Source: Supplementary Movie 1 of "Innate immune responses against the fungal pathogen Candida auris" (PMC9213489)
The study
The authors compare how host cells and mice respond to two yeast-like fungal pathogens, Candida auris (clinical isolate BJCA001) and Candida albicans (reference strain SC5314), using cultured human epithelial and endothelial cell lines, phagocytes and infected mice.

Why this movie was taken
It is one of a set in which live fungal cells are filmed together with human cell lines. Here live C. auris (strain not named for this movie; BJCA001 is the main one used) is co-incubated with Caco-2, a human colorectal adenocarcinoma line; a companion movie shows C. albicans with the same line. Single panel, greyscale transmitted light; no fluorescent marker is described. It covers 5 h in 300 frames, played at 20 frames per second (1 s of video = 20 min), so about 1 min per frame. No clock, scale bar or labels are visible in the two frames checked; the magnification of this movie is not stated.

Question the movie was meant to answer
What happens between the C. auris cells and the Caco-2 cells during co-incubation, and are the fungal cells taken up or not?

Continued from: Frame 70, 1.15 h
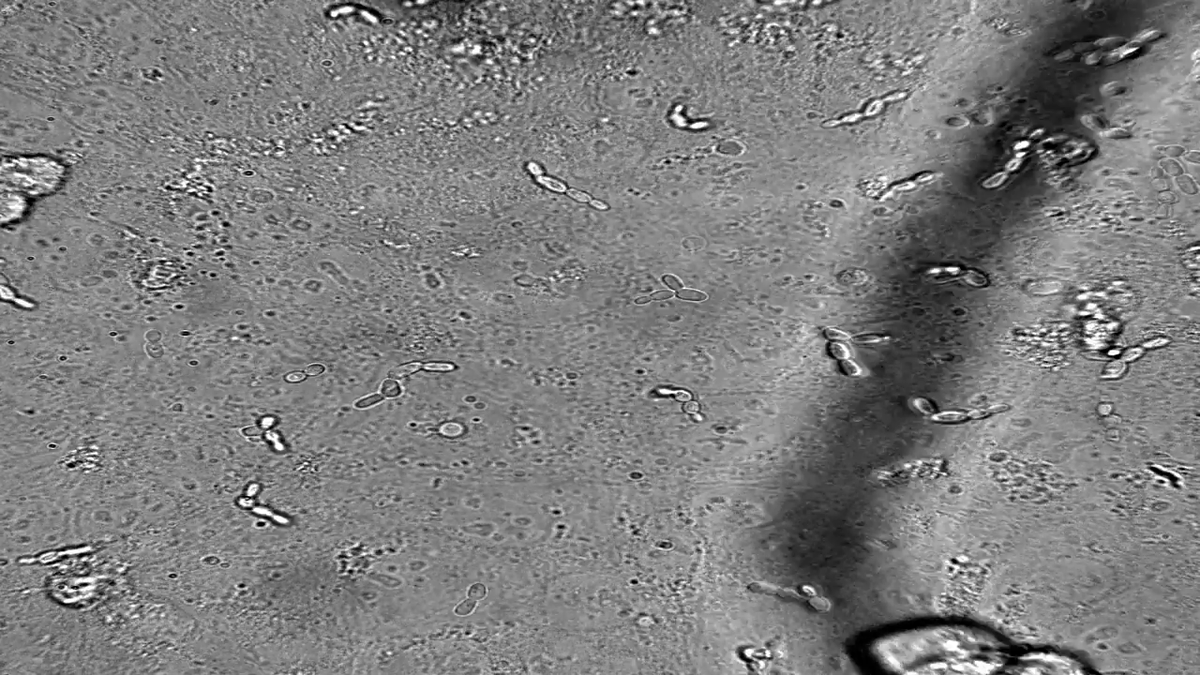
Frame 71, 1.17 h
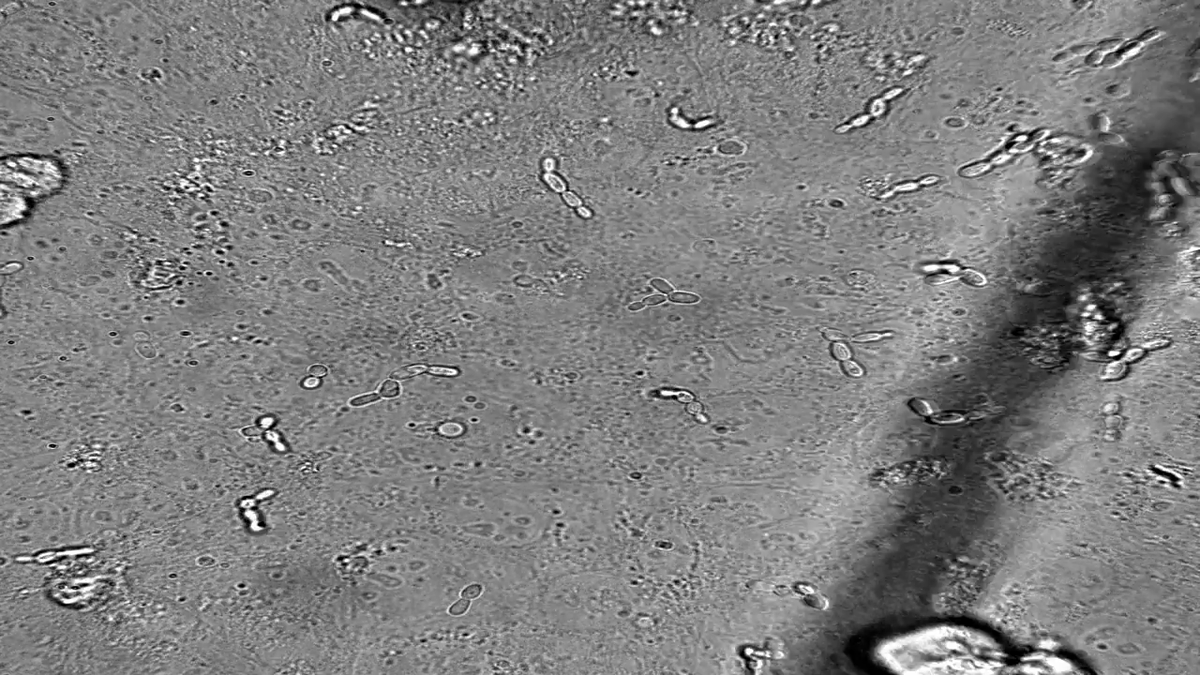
The C. auris chains are still tilting and folding on the Caco-2 sheet, with no visible uptake. A good example lies below the granular host cell near the shrinking gap, where one sharp oval with faint neighbours becomes an upright stack of about three within a minute. These must be existing cells rotating into focus, because budding is far slower. The reverse happens to the large mother cell, whose tapering daughters blur while she stays put, and to a low chain that loses its faint tail.

The hooked chain low in the sheet swings both arms around a nearly fixed middle cell, suggesting contact there and free ends. The central branched group shifts slightly as a unit, so its own hold is probably weak.

By contrast, the chains at the small granular patch and the large granular cell keep their contacts and angles. The chain at the rounded granular cell also keeps its contact, but its outer arm swings back to a flatter angle, which a vacuole wrapped tightly around it would not allow. The granular cell darkens only as the shadow returns, and the cleft host body remains two-lobed.

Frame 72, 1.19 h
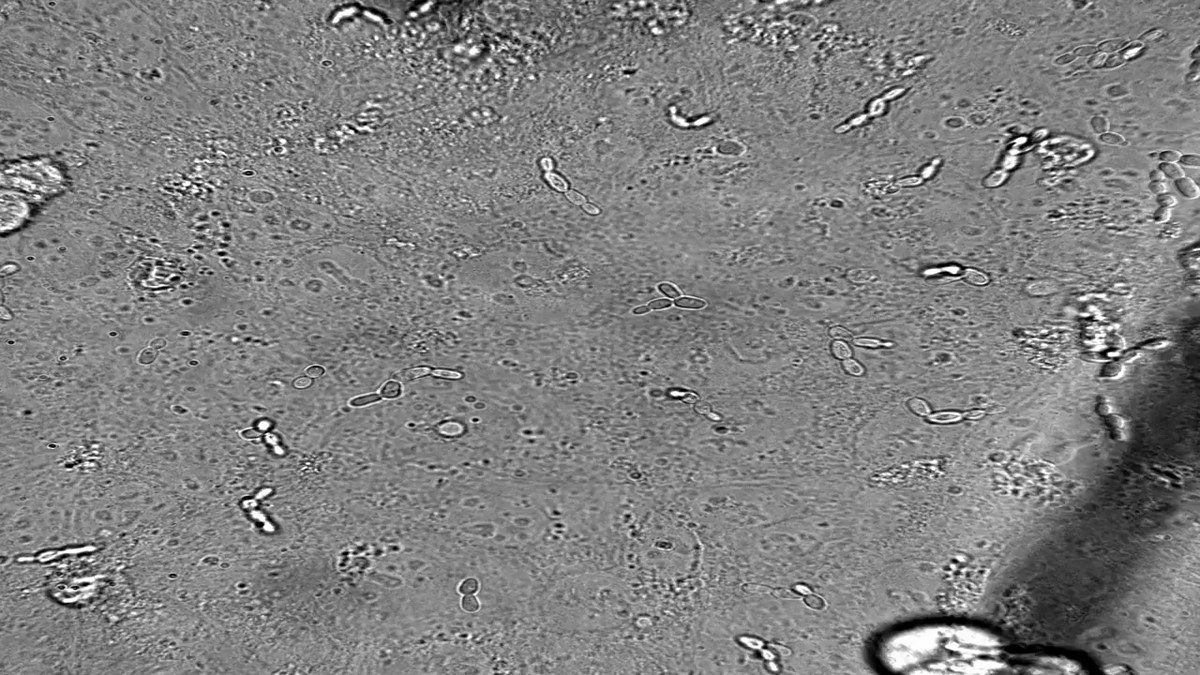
The C. auris chain against the rounded granular host cell pivots again. Within about a minute its outer arm swings from nearly flat to a steeper angle while the inner end stays at the host cell. With swings in both directions over the last few minutes, one end is probably adhered or snagged while the rest hangs free, which argues against a vacuole closed tightly around the chain. The chain at the small granular patch behaves alike: its outer cell kinks away again as its inner end stays near the granules.

Elsewhere, the large mother cell's tapering daughters sharpen again, and faint ovals become clear mother-bud pairs. These are existing cells tilting into focus, too fast to be new buds. The cluster at the field margin, now clear of the shadow, resolves into several separate yeast ovals with no germ tubes.

The branched group barely moves, and the cleft host body remains two-lobed. No uptake is visible.

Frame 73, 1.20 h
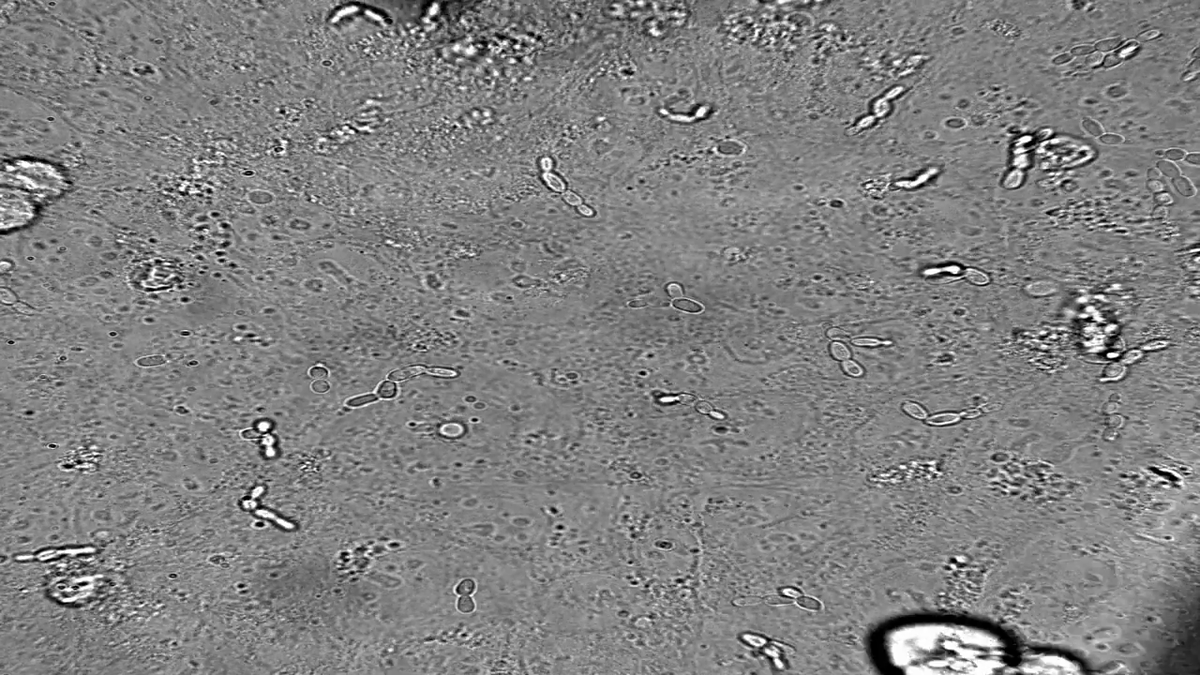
The C. auris chain against the rounded granular host cell keeps pivoting, its outer arm now nearly upright while its inner end stays at the host. Two swings in a row about the same end strengthen the case for one local hold, adhesion or snagging, with the rest free.

The central branched group, steady at 1.19 h, now tips: one daughter fades while the other two turn together, so its hold is also loose. The stack below the granular host cell rotates into an upright row of about four faint ovals, and a low mother-bud pair shows a long third cell beside it. One pair elsewhere appears as a single oval, probably turned or overlapped. These changes within a minute are existing cells reorienting, not budding or separation.

The shadow has almost left, and the Caco-2 granular patches beneath it persist with no obvious injury. The cleft host body is still two-lobed. No germ tubes, enclosing membranes or uptake are visible.

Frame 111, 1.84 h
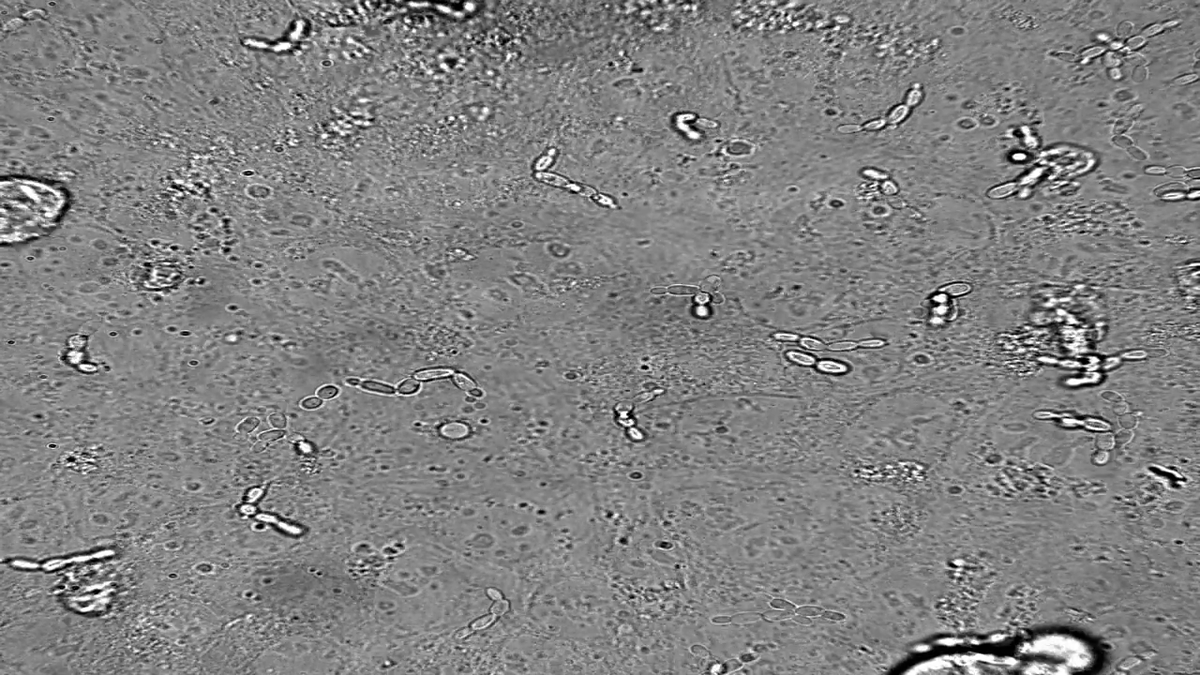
The C. auris yeasts are multiplying as chains and collecting into clumps on the Caco-2 sheet, rather than being taken up. Over these 38 minutes budding is fast enough to count: the long chain in the middle of the sheet goes from about four ovals to five or six, keeping its place, and the branched groups gain arms. Tilting still inflates some counts. Constrictions persist and no germ tubes appear.

The bent chain near the large granular host cell crosses part of the sheet at about 1.5-1.55 h. It swings, leaves its spot and a matching chain appears against the faint stack below that cell, where it stays. This suggests yeast chains can detach, drift and lodge against each other; entanglement or cell-cell adhesion could hold them. The chains at the two granular host cells stay in contact but become more branched, and the one at the rounded cell swings past upright and then flat again, still without an enclosing membrane.

The last remnant of the epithelial gap closes in view by about 1.3 h, despite the nearby yeasts. The cleft host body now shows one rounded outline, which weakens the case for completed division, unless one lobe moved out of view.

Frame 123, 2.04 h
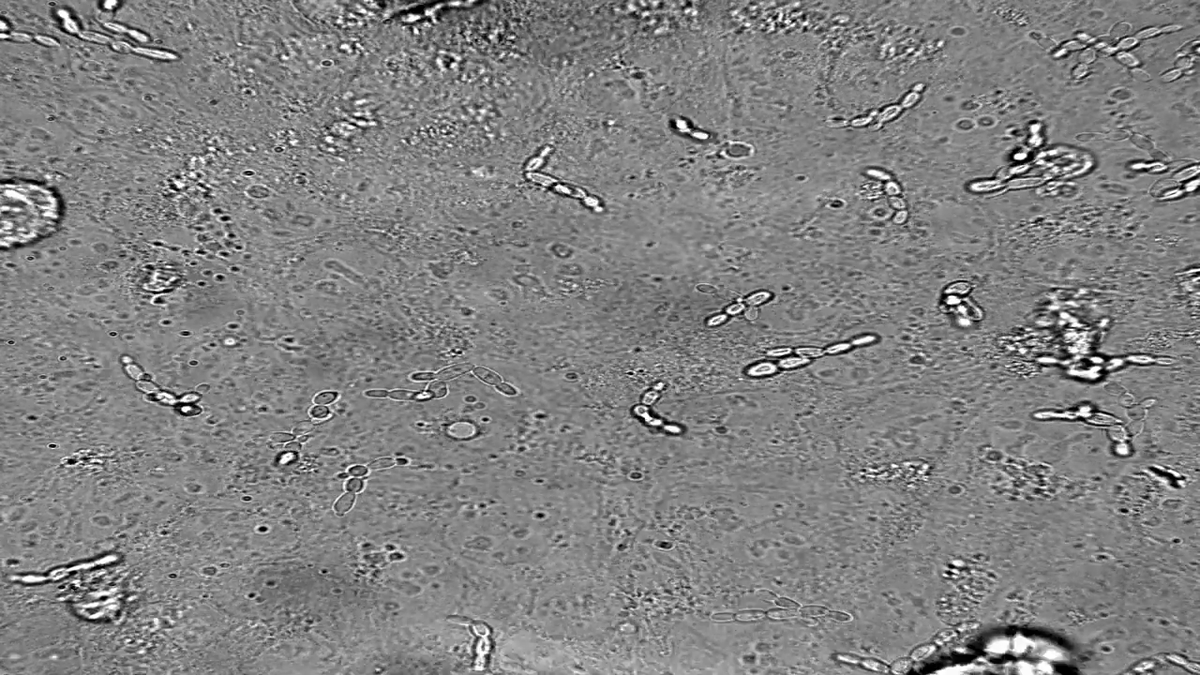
The C. auris chains are being moved around and brought together on the Caco-2 sheet, faster than budding could remodel them. Between 1.92 and 1.94 h the forked chain low in the sheet jumps sideways, and a short chain near another margin leaves its spot. Host granules stay put, so this is not stage drift; a fluid disturbance probably broke weak holds.

A curved chain shows about five ovals, partly by tilting flat, then swings over and meets a small drifting yeast body by 2.04 h. Contact could become entanglement or cell-cell adhesion, but neither is shown yet. The long middle chain holds until about 2.01 h, then shifts and folds sharply. The two ovals it leaves behind are a separate mother-bud pair that its growing end had touched by about 1.9 h, so a contact between neighbours fails here, not a mother-bud junction. Other chains arrive beside the large, lobed refractile host body.

Chains at the granular host cells keep contact, one with a longer arm in view. Host granules look unchanged, and no germ tubes, enclosing membranes or uptake are visible.

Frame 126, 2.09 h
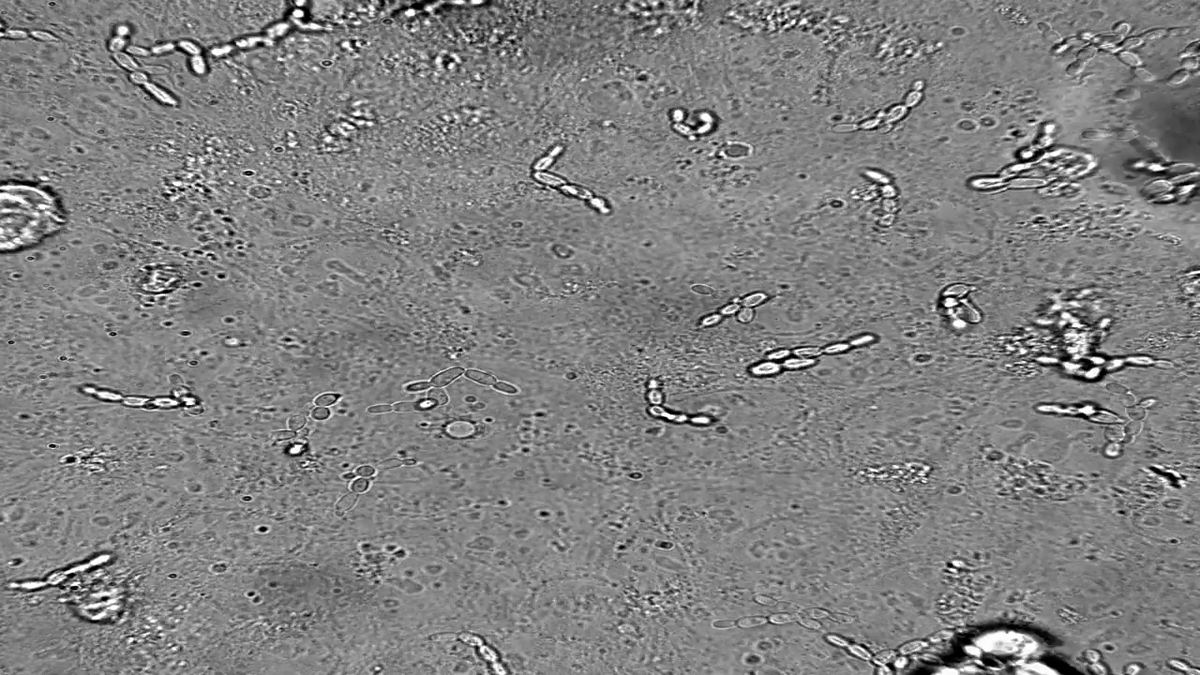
The C. auris chains are still gathering into larger assemblies by drifting as well as budding, and none is visibly taken up. At the margin on the side of the rounded host body that had earlier been cleft, a resident chain steepens and shifts, then a longer branched chain of at least six ovals comes alongside it by 2.09 h. Only a fragment was in view at 2.07 h, so it was carried in or tilted into focus, not grown. The two nearly touch, but joining is unproven.

Elsewhere, the curved chain that had met a small drifting body swings its outer arm steadily flat over about three minutes while its branched inner end barely moves, as expected of a one-ended tether. A two-oval group opens into a bent chain and then curls, showing flexible mother-bud junctions, with some cells tilting into view.

A broad shadow crosses the sheet in about three minutes, supporting an out-of-focus body drifting above. The granular Caco-2 patches it passes reappear unchanged, and the chains beside the granular cell mostly keep their places, with no germ tubes or enclosing membranes.

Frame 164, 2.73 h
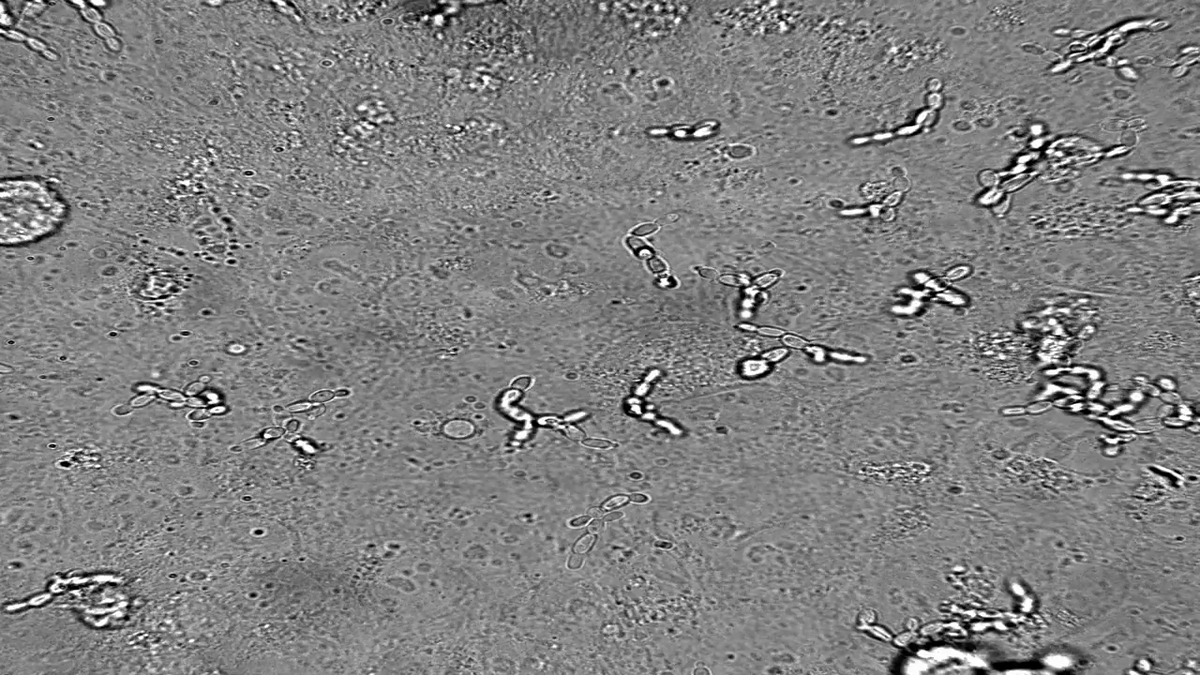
The C. auris yeasts are building larger clumps both by budding and by chains meeting, still with no clear uptake. At the base of the large granular host cell, the resident chain and the branched chain below it stay separate until about 2.41 h. By 2.51 h the resident chain has folded into its neighbour, and the tangle then persists and gains ovals. This lasting contact favours entanglement or cell-cell adhesion, though neither is proven. By contrast, the two assemblies that nearly touched at the other margin stay side by side until about 2.2 h, then one leaves view by 2.26 h, so contact does not always hold.

Budding adds side branches at the rounded granular host cell and the small granular patch, over tens of minutes. A thin chain that already lay near the rounded cell's far side brings a cell against it from about 2.5 h, and a bright cell is lodged there by 2.6 h, so yeasts now flank it. Its granular outline persists and the arms project freely, which looks like surface contact rather than engulfment. Elsewhere one oval in a paired group swells and rounds up. Constrictions remain between cells, with no germ tubes.

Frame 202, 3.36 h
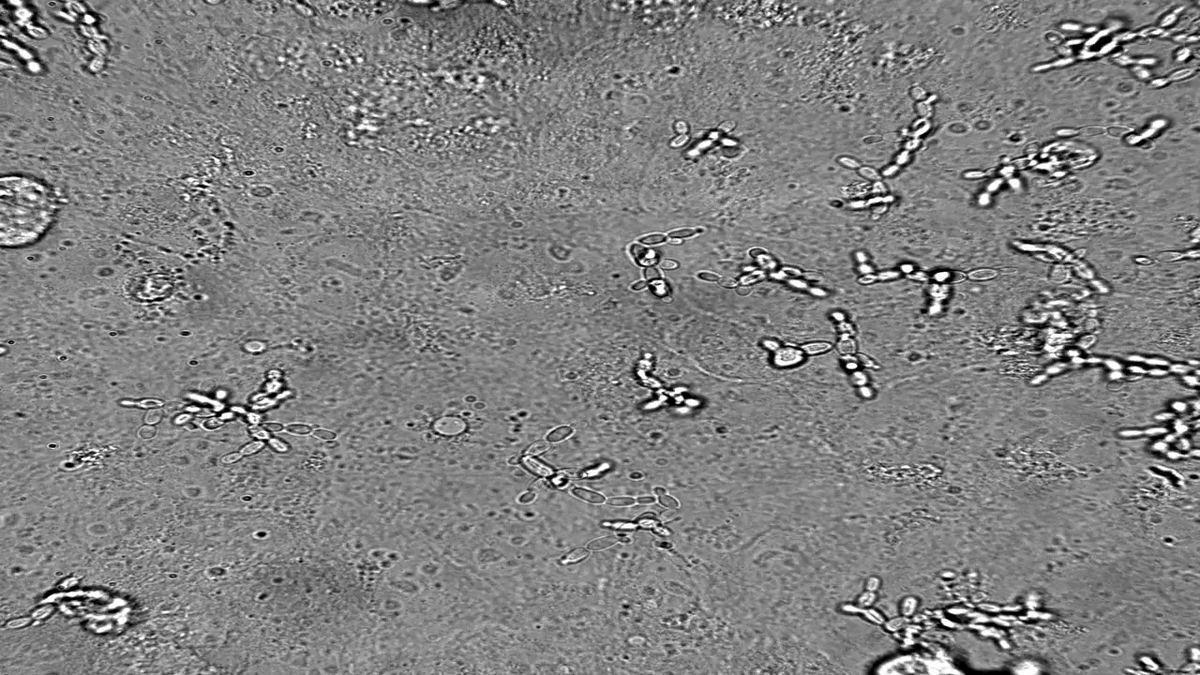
The C. auris yeasts keep budding into branched clumps, but these prove reversible: some come apart while others form, and none shows clear uptake. The tangle at the base of the large granular host cell splits by about 2.78 h, with one chain left at the cell and the rest displaced, so its hold was weak. Another chain then reaches the resident one by 3.04 h and stays.

Likewise, a rosette of about four ovals breaks from the clump on the rounded granular host cell within about a minute, at 2.84-2.86 h, then drifts to lie above the large granular cell. Such easy release argues that these yeasts were outside the host. The rounded cell's outline persists, with other yeasts still attached.

Elsewhere, two clumps meet by about 3.0 h and remain together to 3.36 h, and an elongating chain reaches the small granular patch by 3.26 h. The swollen yeast in the middle of the sheet is now a bright, rounded pear with a small knob, probably a bud, beside a normal oval. Slower lengthening and side branching of the others, with constrictions and no germ tubes, fits incomplete mother-daughter separation.

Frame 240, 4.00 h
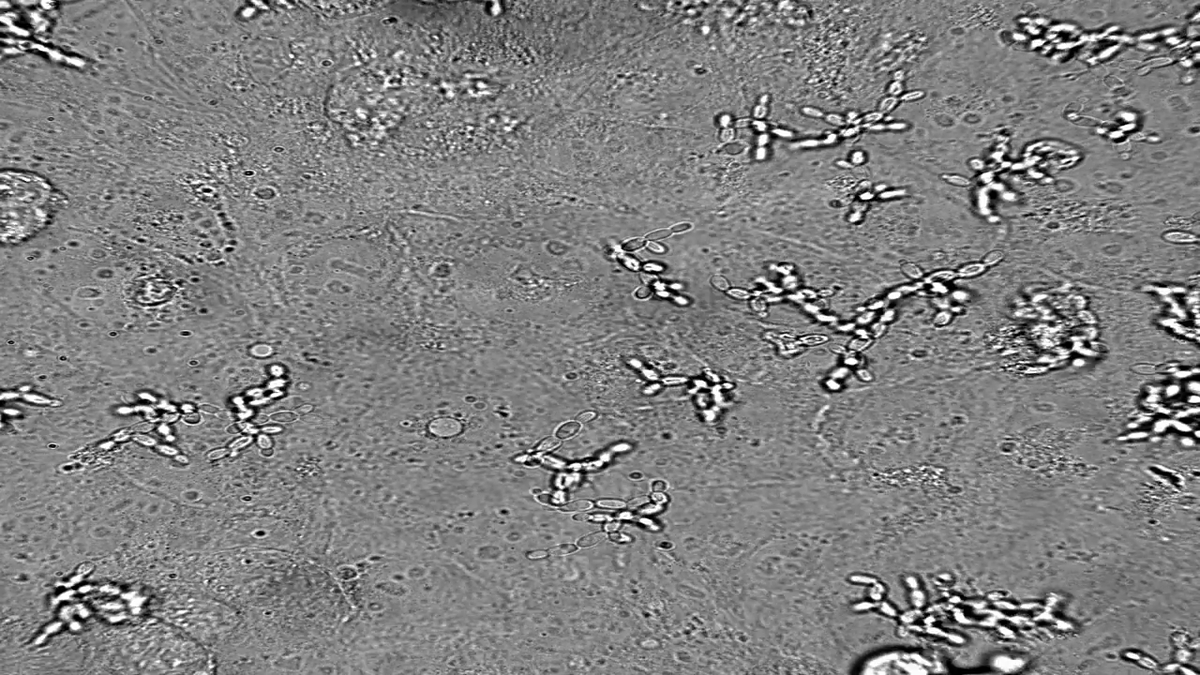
The C. auris yeasts are now linking chains into a network on the Caco-2 sheet, with no clear uptake. In the middle of the sheet, one branched chain swings its arm flat and lengthens. It meets the neighbouring upright chain by 3.68-3.78 h, and the joined, bushier group persists to 4.00 h. Budding probably closes gaps that drift alone might not, though contact does not prove cell-cell adhesion.

One yeast dies beside this network. The swollen, bright cell stays intact until 3.70 h, then collapses within about a minute into a crumpled, dull outline that does not recover, while the oval beside it stays whole. Such sudden loss of shape and refractility fits lysis, perhaps after a wall defect, but the movie does not show the cause.

Other links fail. The elongating chain meets the yeasts at the small granular patch again by about 3.56 h, separates by 3.80 h, leaving some yeasts behind, and reaches another group by 4.00 h. A large clump on the opposite side splits at about 3.8 h. The rosette above the large granular host cell moves away by 3.46 h, and the chain at that cell's base loses its long outer arm. The rounded granular cell keeps its outline beneath a denser clump.

